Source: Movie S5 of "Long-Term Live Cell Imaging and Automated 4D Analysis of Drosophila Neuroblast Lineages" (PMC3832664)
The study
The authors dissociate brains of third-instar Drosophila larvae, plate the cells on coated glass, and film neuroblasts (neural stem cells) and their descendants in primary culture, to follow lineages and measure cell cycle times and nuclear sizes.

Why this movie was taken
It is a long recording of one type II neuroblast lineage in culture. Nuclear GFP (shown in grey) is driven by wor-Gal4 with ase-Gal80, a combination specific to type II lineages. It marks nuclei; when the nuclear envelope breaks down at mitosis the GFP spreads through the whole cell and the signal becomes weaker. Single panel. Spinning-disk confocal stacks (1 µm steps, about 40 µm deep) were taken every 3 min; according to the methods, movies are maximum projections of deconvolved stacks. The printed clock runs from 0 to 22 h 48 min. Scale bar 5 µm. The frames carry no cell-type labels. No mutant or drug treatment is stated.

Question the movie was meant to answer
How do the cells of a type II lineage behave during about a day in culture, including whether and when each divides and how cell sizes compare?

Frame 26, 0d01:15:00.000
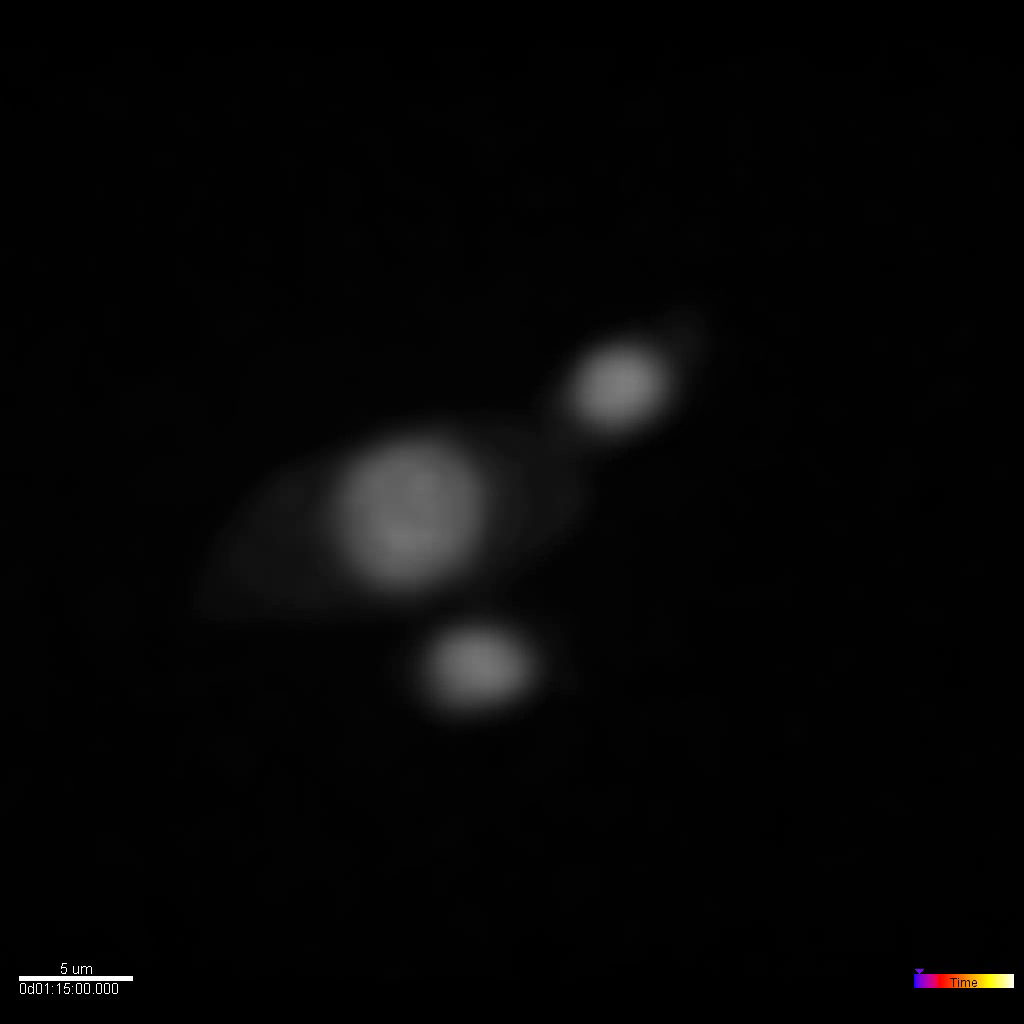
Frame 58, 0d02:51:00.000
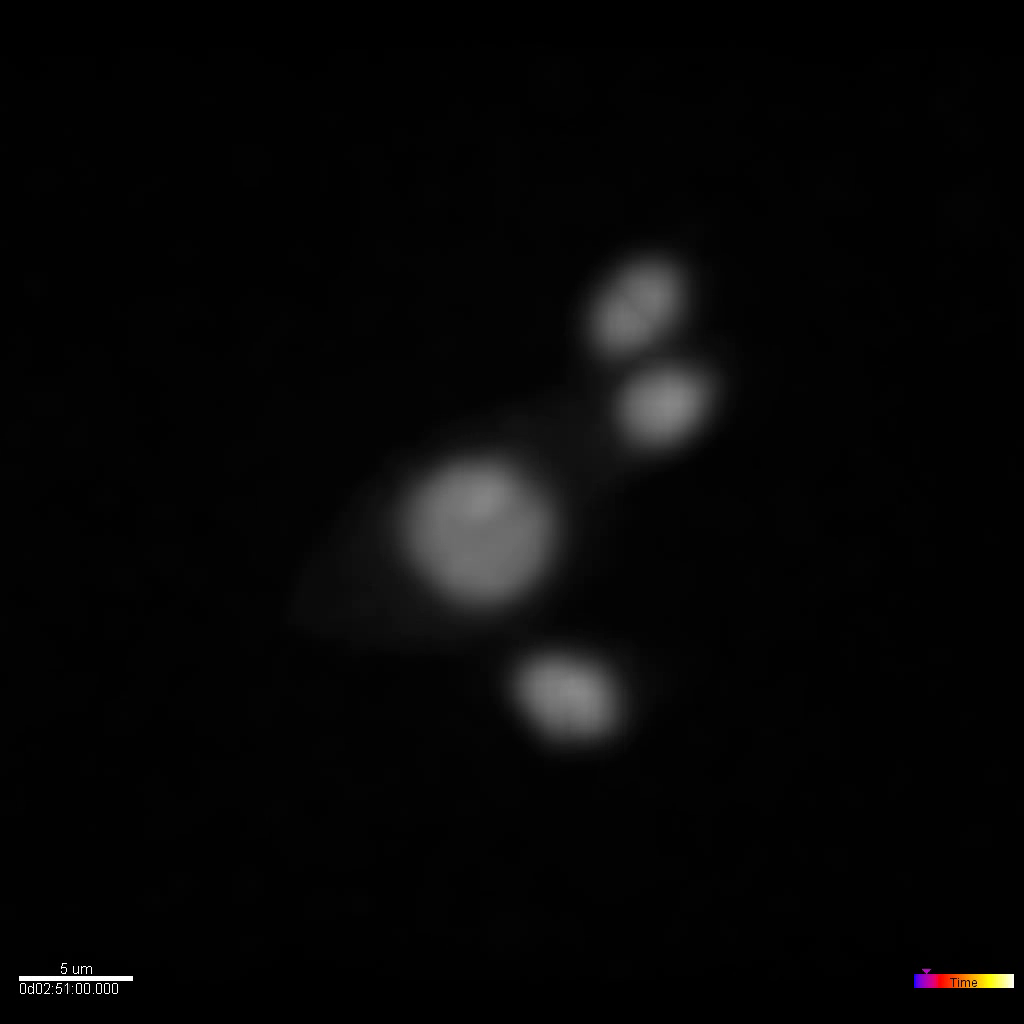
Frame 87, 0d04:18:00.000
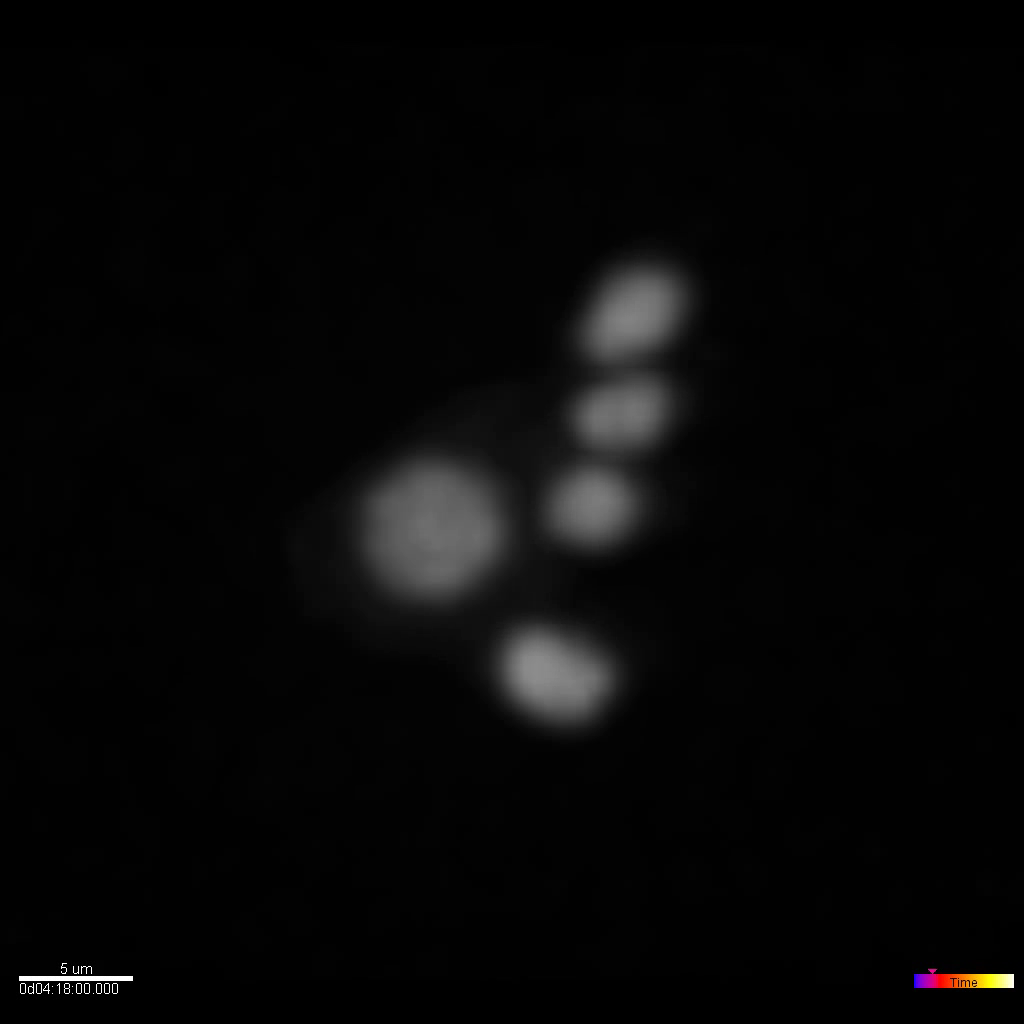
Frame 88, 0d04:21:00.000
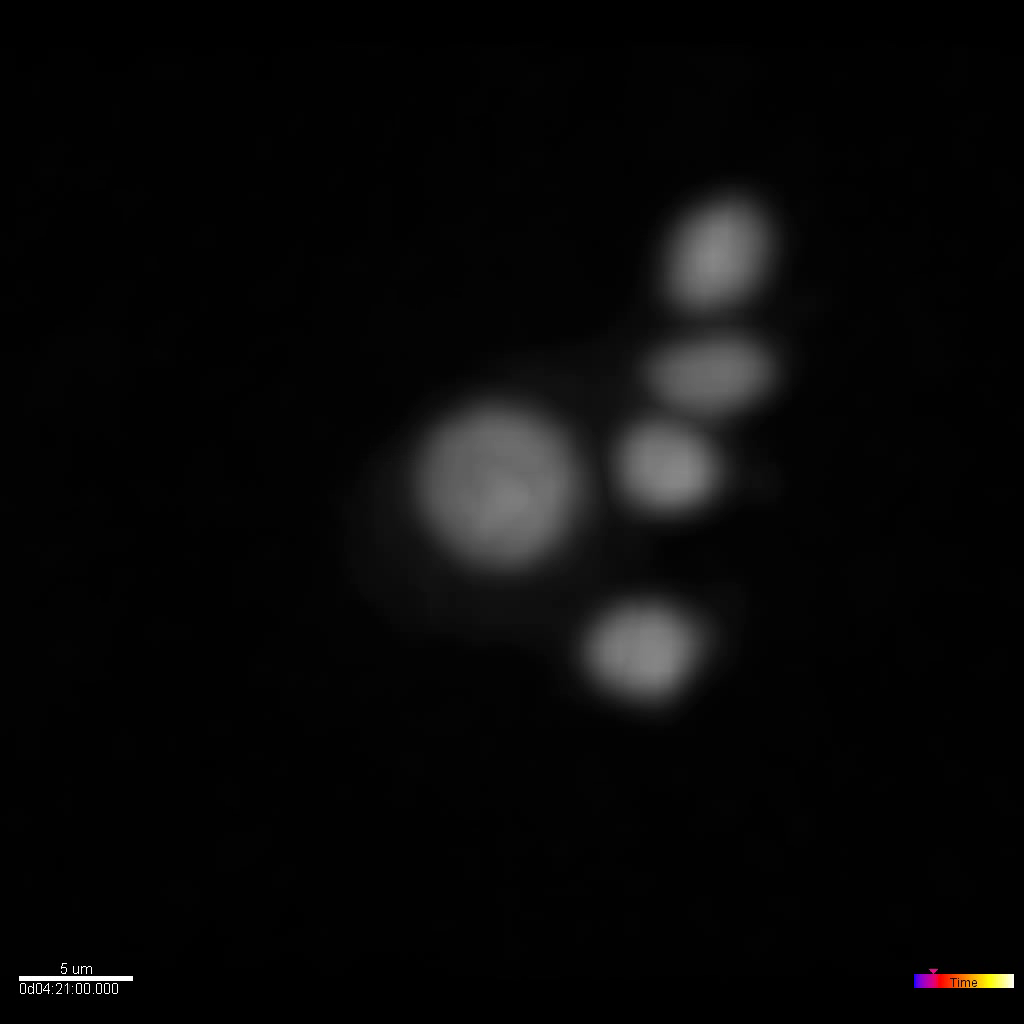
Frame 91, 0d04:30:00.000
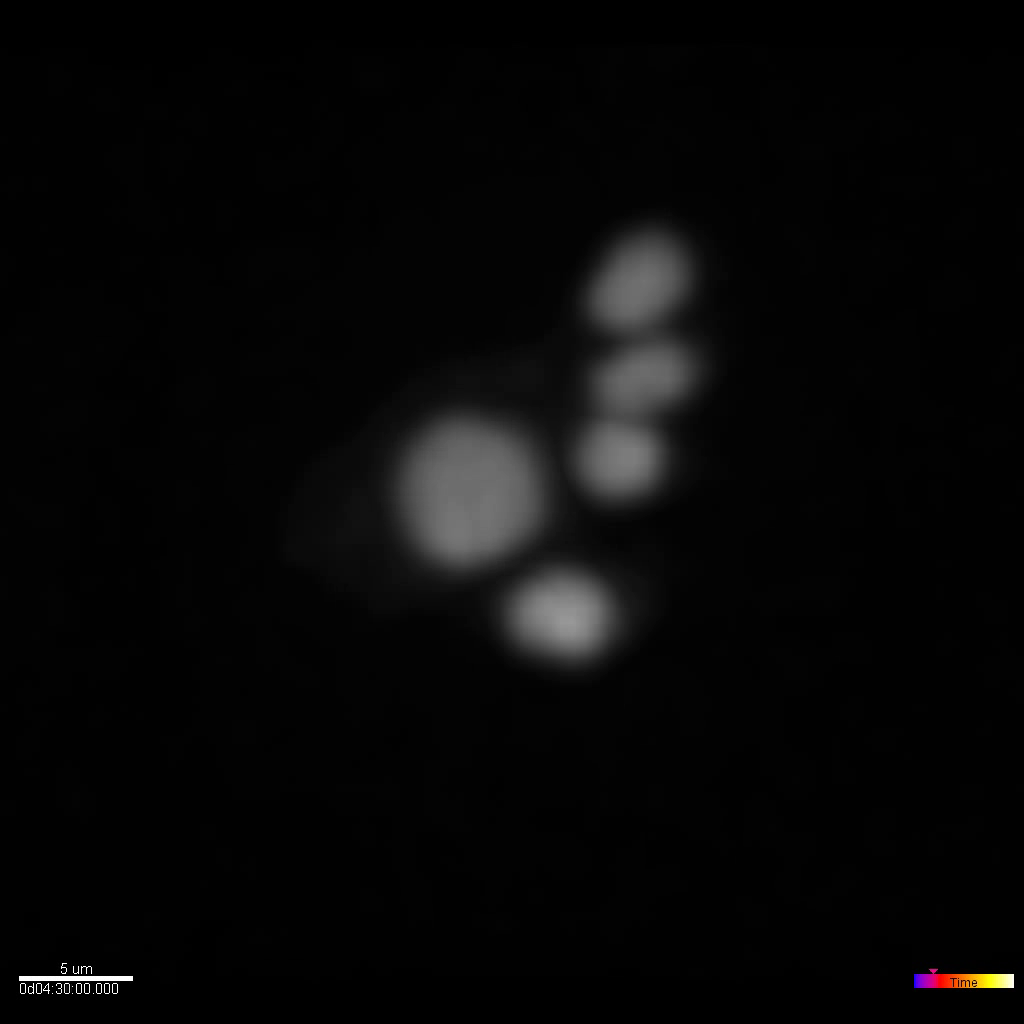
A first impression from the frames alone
First mitoses of the oldest progenitors converge in time although their births are spread out. Seen: the first and second daughters are born about 1.5 h apart but enter first mitosis only about 40 min apart. The older neighbour, present from time zero and so at least 7 h old, divides at 7:03, between them. Waits run about 5.9, 5.1, 4.5, 4.75 and 4.5 h, falling and then levelling. Established: new type II daughters need several hours to mature before dividing. Inference: the oldest cells may have been held back by dissociation or plating and released together near 7 h. If so, INP maturation or mitotic entry is more sensitive to culture shock than the neuroblast, which kept its 78–90 min rhythm. The roughly 4.5 h plateau might then be the undisturbed delay.

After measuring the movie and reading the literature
Early stem-cell daughters wait longest before first division
In two of three cultured fly neural stem cell families, the first daughter born on film waited longer before dividing than the second, so cells born 1.5 hours apart divided only about 40-45 minutes apart; the third family did not show this, and the cause was not tested.

The daughters of a type II neuroblast are immature progenitors that must mature for hours before their first division. The test that would establish the reader's cause, varying the time since dissociation, cannot be run on these movies, and replication is split: the first daughter waits longer than the second in two of three lineages.

In the main movie the timing is as the reader said. I scored births at neuroblast cytokinesis and first mitoses at envelope breakdown. Daughters 1 to 5 wait 5.85, 5.1, 4.5, 4.7 and 4.5 h. The first two are born 90 min apart and enter mitosis 45 min apart. The neighbour present from the first frame divides between them, after at least 7 h. The authors' annotated Movie S6, which appears to show this lineage, gives the same order. The plateau rests on three cells; the sixth daughter is lost when it crosses the seventh.

Was the neighbour already cycling? At time zero its nucleus has a newborn's area (5574 against 5400-5554 pixels), and progenitors here redivide in about 2.6 h, so a recently born cell is more likely. Its birth was not seen.

In S3, daughters born 30 frames apart divide 13 apart (5.05 and 4.2 h). But its older neighbour divides only at frame 173, at least 8.6 h old, long after both, and a third wait of about 4.55 h, less certain, does not continue the fall. In S4 the first two daughters wait 3.8 and 3.7 h. Release together near 7 h is therefore seen in one lineage of three.

Slow recovery from dissociation could explain the longer early waits, and the neuroblast's own speed-up from 90 to 78 min fits it, as does the shortening cycle of another neuroblast in Figure 3D. Yet that speed-up undercuts the claim that progenitors alone were affected, the neuroblast later slows to 121 min, and the early flat size of daughter 1 is shared by daughters 2 and 4. Natural variation, warming and crowding stay open.

The paper pools first divisions into one value, 6.6 h from six cells with a wide spread, and for its plotted example followed only the first progenitor through a full cycle. It does not give wait against birth order. If the trend were general, that mean could be biased upward; three lineages, one of them contrary, cannot show that. Two searches found no such plot.

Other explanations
1. Ordinary cell-to-cell variation read as a trend in few cells (about 35%). For: the paper's 6.6 h has an SD of about 1.7 h read from Fig. 4A (n=6), wider than this whole range; S4 flat. Against: ordered D1 > D2 > D3 in the main movie and D1 > D2 in S3.
2. Lineage growth or crowding (about 12%). For: later daughters have more neighbours. Against: the S4 cluster also grows, yet waits are flat. Not tested separately.
3. Warming after 1 h at room temperature, or medium change just before imaging (about 10%). For: Methods; the NB speeds up too. Against: stage temperature is not given; D3 is already at the final value while the NB is still shortening. Not testable here.
4. For the neighbour only: a mature INP between cycles, or a cell of another clone (about 25% for that cell). For: never seen born. Against: newborn-sized nucleus at f1, more than 7 h without division whereas INPs here redivide after about 50-54 frames, and the authors colour it as an INP. Size alone cannot exclude an arrested older cell.
5. Frame or clock artefact (<3%): printed clock agrees with 3 min/frame.

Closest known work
Nearest, opened and read in full: PMC3832664 (source). Same: first INP division timed in the same cultures, mean 6.6 h, 3-9 h maturation predicted by clonal work. What is left as new: dependence of the wait on birth order (2 of 3 lineages), not its cause.
PMC2265709 (Bello 2008; abstract opening only): transit-amplifying divisions in these lineages; no birth-order effect in the part shown.
PMC4221738 and PMC4221733 (Buttonhead, Trithorax; abstract openings only): genetic control of INP fate, not timing in culture.
Only two searches were run, and no literature paper beyond the source was opened, so absence from print is weakly tested.

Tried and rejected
- Common release near 7 h: seen in 1 of 3 lineages (main). In S3 first mitoses are f121, f133-134 and f173, the oldest last or tied; in S4 spacing is kept.
- NB unaffected: rejected; 90 to 78 min, later 121 min.
- D1's flat nuclear size as a sign of culture delay: dropped; D2 and D4 also start flat.
- Using D6 and D7 to test the plateau: abandoned, identities cross. Movie S6 appears to end near main f219, before D6 divides.
- Late automated nuclear areas are inflated by merged nuclei (D3 9790 px); only early isolated nuclei in a check are used.
- S3's D3 (about 4.55 h, longer than D2's 4.2 h, so against a steady fall) is identity-inferred in a crowded cluster and given little weight.
- Later waits in S4 (D3, D4) were not scored.

